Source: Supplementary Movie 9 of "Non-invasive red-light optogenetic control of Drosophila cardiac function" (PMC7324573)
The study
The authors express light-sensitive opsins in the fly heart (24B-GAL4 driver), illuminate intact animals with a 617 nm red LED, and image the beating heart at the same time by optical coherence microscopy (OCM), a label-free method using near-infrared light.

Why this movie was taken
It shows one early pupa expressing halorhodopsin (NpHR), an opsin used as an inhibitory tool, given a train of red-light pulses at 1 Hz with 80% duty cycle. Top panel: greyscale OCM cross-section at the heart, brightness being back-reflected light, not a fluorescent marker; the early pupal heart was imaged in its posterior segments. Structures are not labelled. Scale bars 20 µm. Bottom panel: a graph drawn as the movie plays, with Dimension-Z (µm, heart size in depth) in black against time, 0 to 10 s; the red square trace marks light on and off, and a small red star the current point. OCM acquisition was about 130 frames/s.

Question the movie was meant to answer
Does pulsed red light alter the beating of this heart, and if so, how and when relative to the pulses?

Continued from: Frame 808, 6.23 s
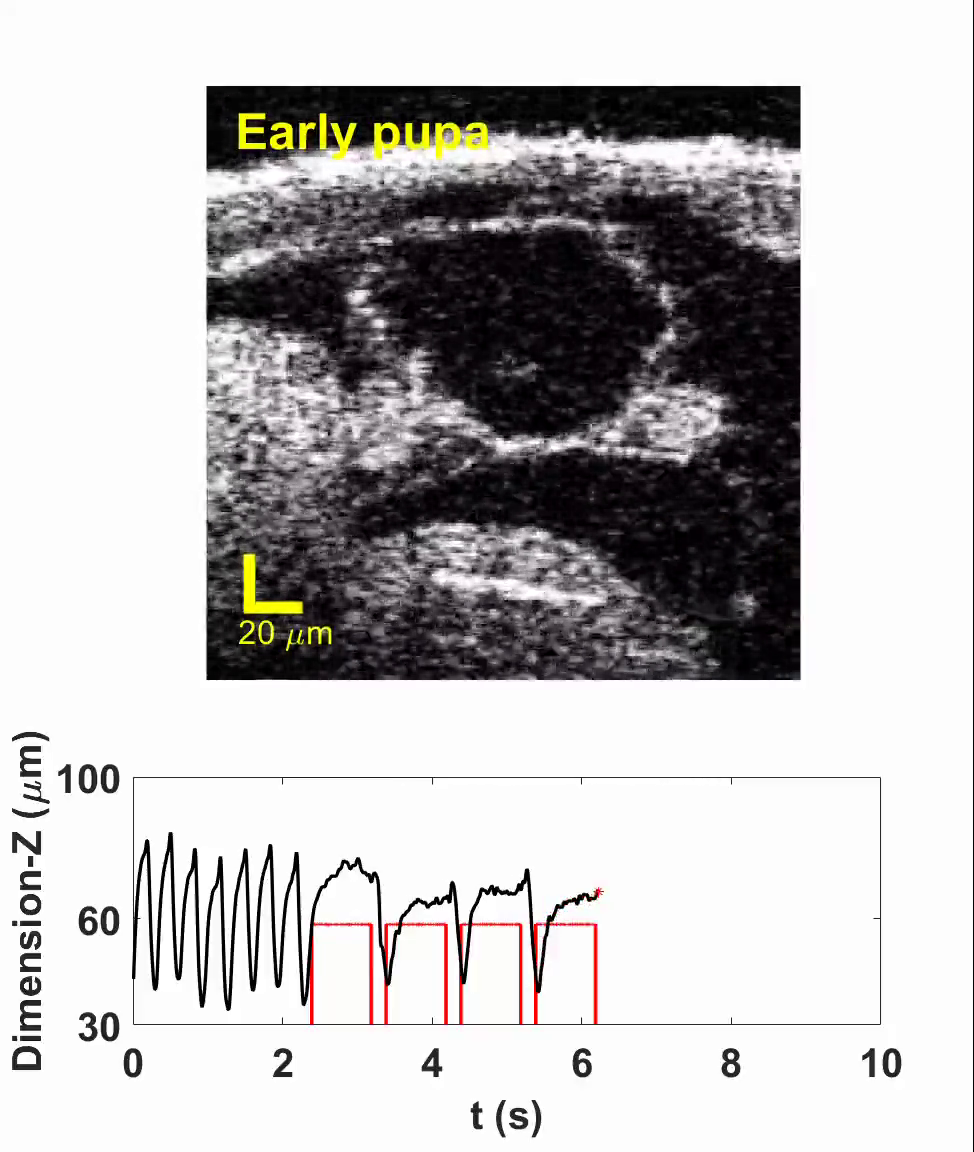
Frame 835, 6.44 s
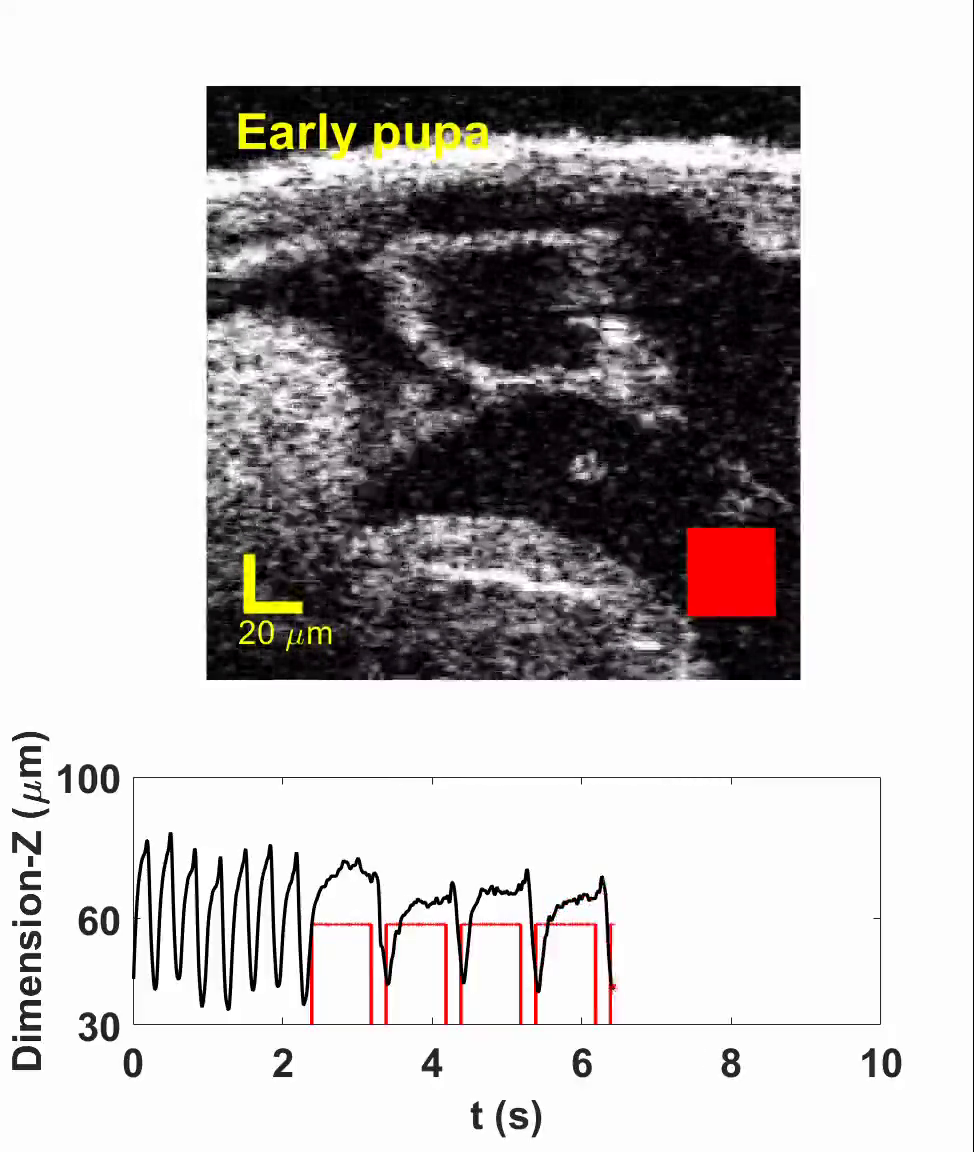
The heart gives its fourth released beat in the fourth dark gap, so the 1:1 locking to the pulses holds. Depth rises from about 68 to 72 µm and turns down near 6.28 s, about 0.09 s after light-off, as predicted. The lumen widens from about 90 to 109 µm during that rise and its inward-bent walls become round, so it really gains about a third in cross-section. This supports haemolymph being pushed in by a neighbouring segment that contracts slightly earlier, still out of view.

The cardiomyocytes then shorten slowly at first and quickly from 6.33 s, reaching about 41 µm near 6.41 s. Light returned near 6.39 s, when most of the shortening was done. The lumen goes on narrowing to 6.44 s although depth has levelled off, and one side wall starts to fold inward. Calcium already released could sustain a last closure under light, but a wall that folds inward looks slack, so passive collapse of a nearly empty tube is as likely.

A particle outside the heart, probably a haemocyte or fat particle, moves up behind the lifting floor and then slows, suggesting that surrounding haemolymph is drawn into the vacated space.

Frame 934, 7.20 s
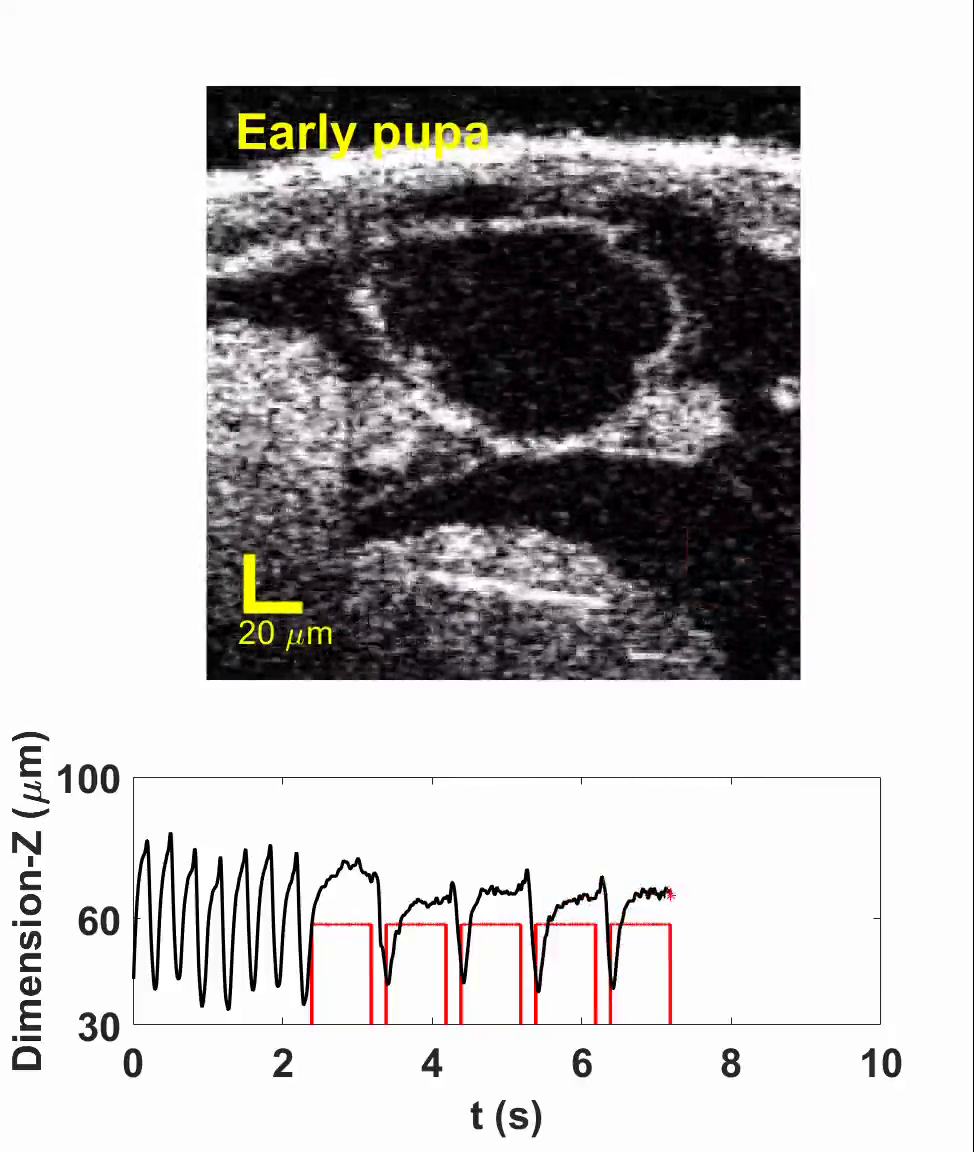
Red light holds the heart in diastole for a fifth full pulse, again with no contraction in about 0.8 s, so the cardiomyocytes still show no escape from inhibition. Depth recovers from about 41 to 60 µm by 6.56 s and levels near 67-68 µm from about 6.82 s, matching earlier lit plateaus.

The tube again reopens underfilled. At 6.56 s the floor is already down but the lumen is pinched at mid-height; by 6.69 s it is about half as wide again, then it creeps wider during the depth plateau. Because the pinched walls bow inward, low pressure in a slack tube explains this better than lasting contraction of the sides, though sliding through the section could contribute. Slow widening with the muscle silent suggests haemolymph is still seeping in.

Compact clumps flank the ventral wall, fitting paired pericardial cells. Fine strands run beneath them while the heart is relaxed; they may belong to alary fibres or to a supporting sheet such as the dorsal diaphragm.

Light ended near 7.19 s, so a beat is due around 7.28 s.

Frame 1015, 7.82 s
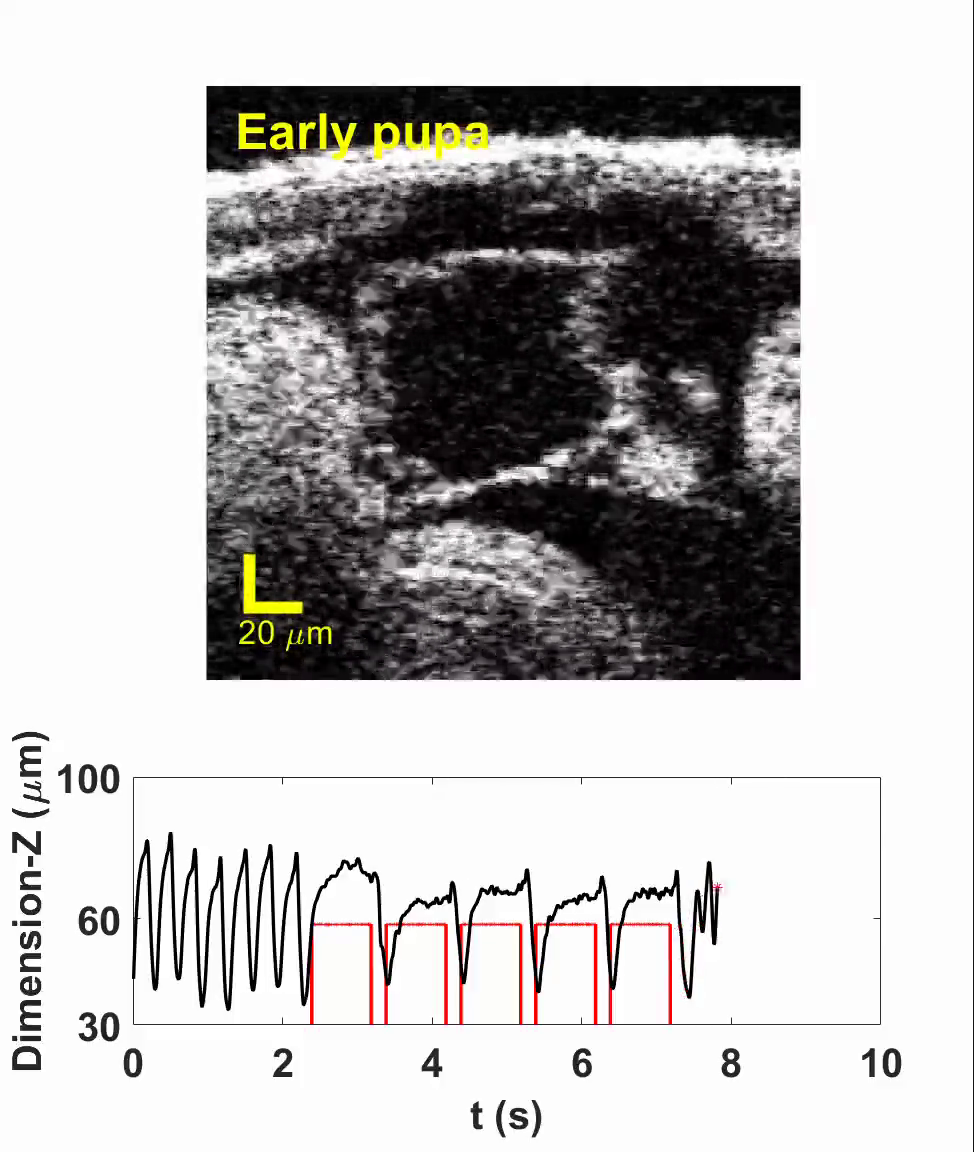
The light train seems to have ended after five pulses, as none starts at 7.39 s, and the heart beats repeatedly instead of once per gap. The first contraction again begins about 0.09 s after light-off: depth falls from about 73 to 38 µm by 7.44 s. It reaches nearly the same trough with no light returning, so late light was not what ended the earlier beats.

The relaxing tube first bows inward at one side, as it did under light, but at 7.55 s it abruptly rounds up, gaining about 60% in cross-section within 0.02 s and reaching about 67 µm. Haemolymph is probably being pushed in from a neighbouring segment that is now active. The cardiomyocytes then shorten early and weakly, twice: depth dips to about 57 µm near 7.61 s and, after a peak of 76 µm, to about 53 µm near 7.78 s, and each time the lumen loses only about half its cross-section. Peaks only 0.16 s apart imply a transient rate near 6 Hz, twice baseline, which suggests rebound excitability, perhaps from chloride loading or recovered calcium channels. Little time for calcium stores to refill could explain the weak strokes.

By 7.82 s the flat roof and corners mark relaxation. But the whole heart sits deeper and fat body has moved in beside it, so sliding may distort these small beats.

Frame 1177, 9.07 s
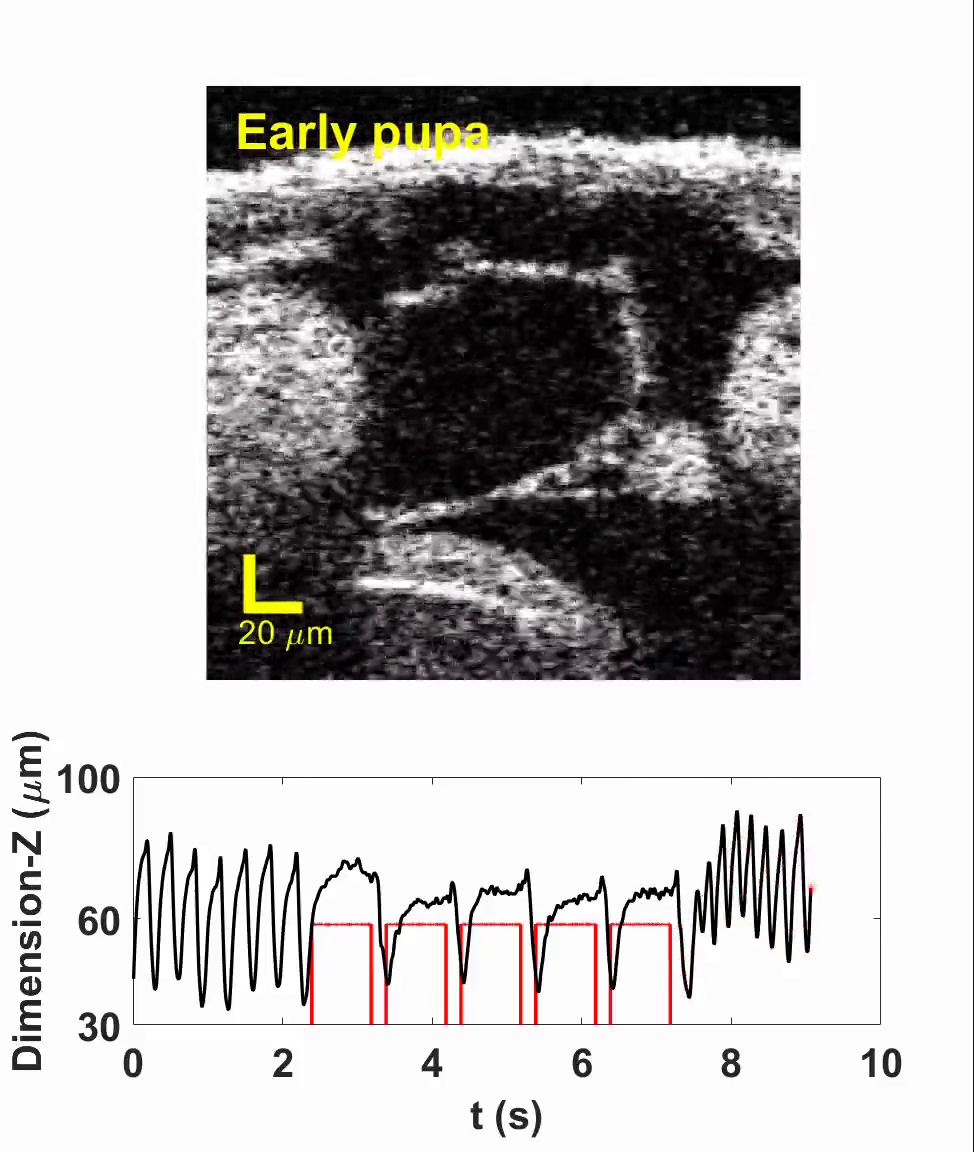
Released from inhibition, the heart does not return straight to its old pace but runs fast, with six more contractions in unlit conditions. Peak intervals lengthen from about 0.19 to 0.25 s, so the pacemaker slows from about 5 to 4 Hz, still above its 3 Hz baseline. This orderly slowing makes the weak early beats at 7.82 s look like real excitations, not sliding artefacts, and fits a fading rebound, perhaps as chloride loading or channel recovery reverses.

The cardiomyocytes regain force as they slow: strokes grow from about 28 to nearly 40 µm, as expected if calcium stores have longer to refill. But emptying stays incomplete, with troughs near 48-62 µm instead of 34-43, while filling reaches 85-90 µm. Each refilling still ends with a swelling as the roof and side wall bulge outward, so inflow ahead of contraction persists. Haemolymph may be accumulating, or tone may be lower.

However, the relaxed heart now presses against the neighbouring fat body and its attached wedge is broader, so a shifted section could account for some of the extra size. At 9.07 s it is refilling again, near 69 µm.

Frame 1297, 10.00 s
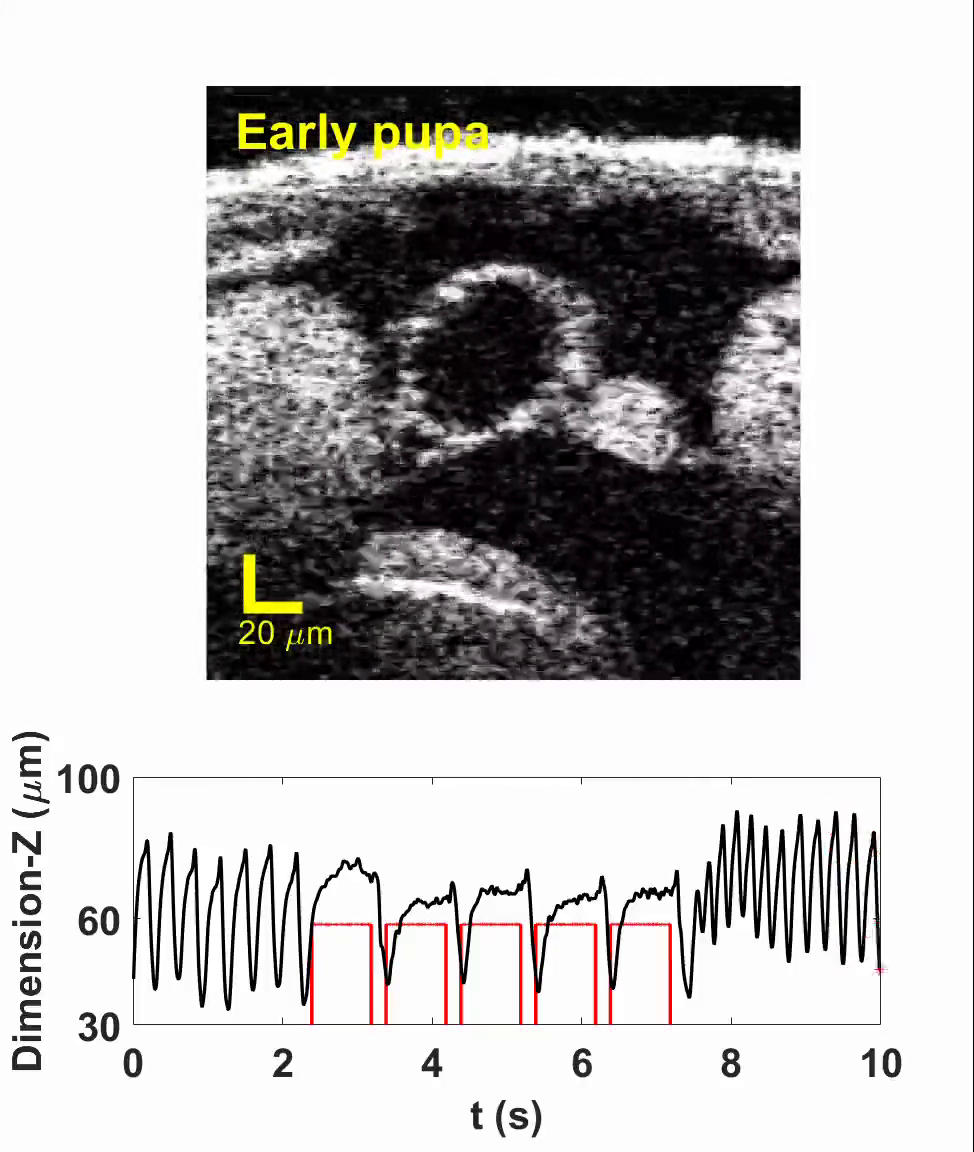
The heart settles into a steady but still fast rhythm, so release from inhibition has restored beating without yet restoring the old pace. Four more unlit contractions come 0.24-0.26 s apart, near 4 Hz, and slowing has almost levelled off nearly 3 s after the last pulse. That is long for a purely electrical rebound. In brain slices, switching off halorhodopsin leaves chloride-loaded cells and a surge of extracellular potassium (PMC10400552); similar ion shifts could keep these cardiomyocytes depolarised. Stretch of a fuller heart or mild warming are other possible causes, none tested here.

Strokes are back to about 40 µm, matching baseline, so 0.25 s between beats now seems enough for calcium handling to support full shortening. The working range has shifted up instead: filling reaches 84-90 µm and troughs stay near 46-52 µm, through retained haemolymph or a changed section.

At similar depth, the shortening ring is rounded at 9.69 s, and the refilling one is flat-roofed and cornered at 9.85 s, so tension and tethering still alternate. The movie ends in systole, with a thick wall. In this animal, light blocks beats, and dark gaps permit them.

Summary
The pupal heart is a myogenic tube: cardiomyocytes contract as a ring and expel haemolymph, then elastic recoil and probably lateral tethers (alary or suspensory attachments) reopen it. From 0 to 2.39 s it beat spontaneously near 3 Hz, with depth cycling between about 77-84 and 34-43 µm.

Red light first arrived at 2.39 s, during relaxation, and no further contraction began until it ended at 3.19 s. Four more pulses, the last ending near 7.19 s, did the same. Contractions already under way when light returned still ran on to about their usual depth. Each light-off was followed about 0.07-0.09 s later by one contraction, so the heart beat at 1 Hz. This fits chloride pumping by halorhodopsin holding the membrane below threshold, although voltage was not measured. In pulses two to five the relaxed heart was also underfilled: its side walls bowed inward and its cross-section ended about a fifth to a third smaller than in the first pulse, then swelled just before each beat.

After the last pulse the heart ran fast and at first weakly, near 5-6 Hz, then settled near 4 Hz by 10 s, with full strokes but a larger, incompletely emptied lumen. Any return to the resting rate lies beyond this recording.

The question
Yes: pulsed red light stops this heart in diastole and limits it to one beat per dark gap. The trace answers this clearly for this animal. Seven unlit beats precede the train (frames to 2.27 s). The lumen then stays open through five lit periods, as at 3.19, 5.21, 6.23 and 7.20 s, and contraction follows each light-off (4.44, 5.42, 6.44 and 7.82 s). The mechanism is answered only partly. The movie has no opsin-free control, and one cross-section cannot show whether light silences the pacemaker or blocks excitation locally. In other work on larval hearts, light stopped 24B-driven halorhodopsin hearts but not those of the undriven parental line, which argues against a direct light effect; some hearts hyperpolarised, while one stopped with little or no hyperpolarisation (PMC6789470). Sliding through the section affects size more than beat timing.

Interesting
1. Release is followed by fast beating, initially with weak strokes, and the rate stays above baseline at 10 s. In the study's larva given a similar train, the rate also rose afterwards and the working depth shifted up. Two early pupae given single pulses differed: a 5 s pulse was followed by faster beating, a 2 s pulse was not. A dose-dependent ion load, chloride or a potassium surge like that seen in brain slices (PMC10400552), could drive it, with short intervals limiting calcium refilling. The rate change is clear, the cause a guess. Varied pulse number, longer recordings and a chloride-independent silencer would help.

2. The lumen swells by about a tenth to a half just before released contractions, but not during the lit plateaus; unlit beats show a smaller final swelling. A neighbouring segment may contract first and push haemolymph in, which would also explain why a silenced heart refills slowly. I am confident of the swelling, less so of its source. Imaging lengthwise, or two sections at once, would test it.

3. Released systole is slower than spontaneous systole: the main fall in cross-section takes about 0.08-0.14 s in the released beats against 0.06-0.07 s in all seven unlit ones. Activation may be less synchronous after inhibition. The difference is consistent, but section shifts could contribute. Fast calcium imaging around the ring, with volumetric OCM, could settle this.

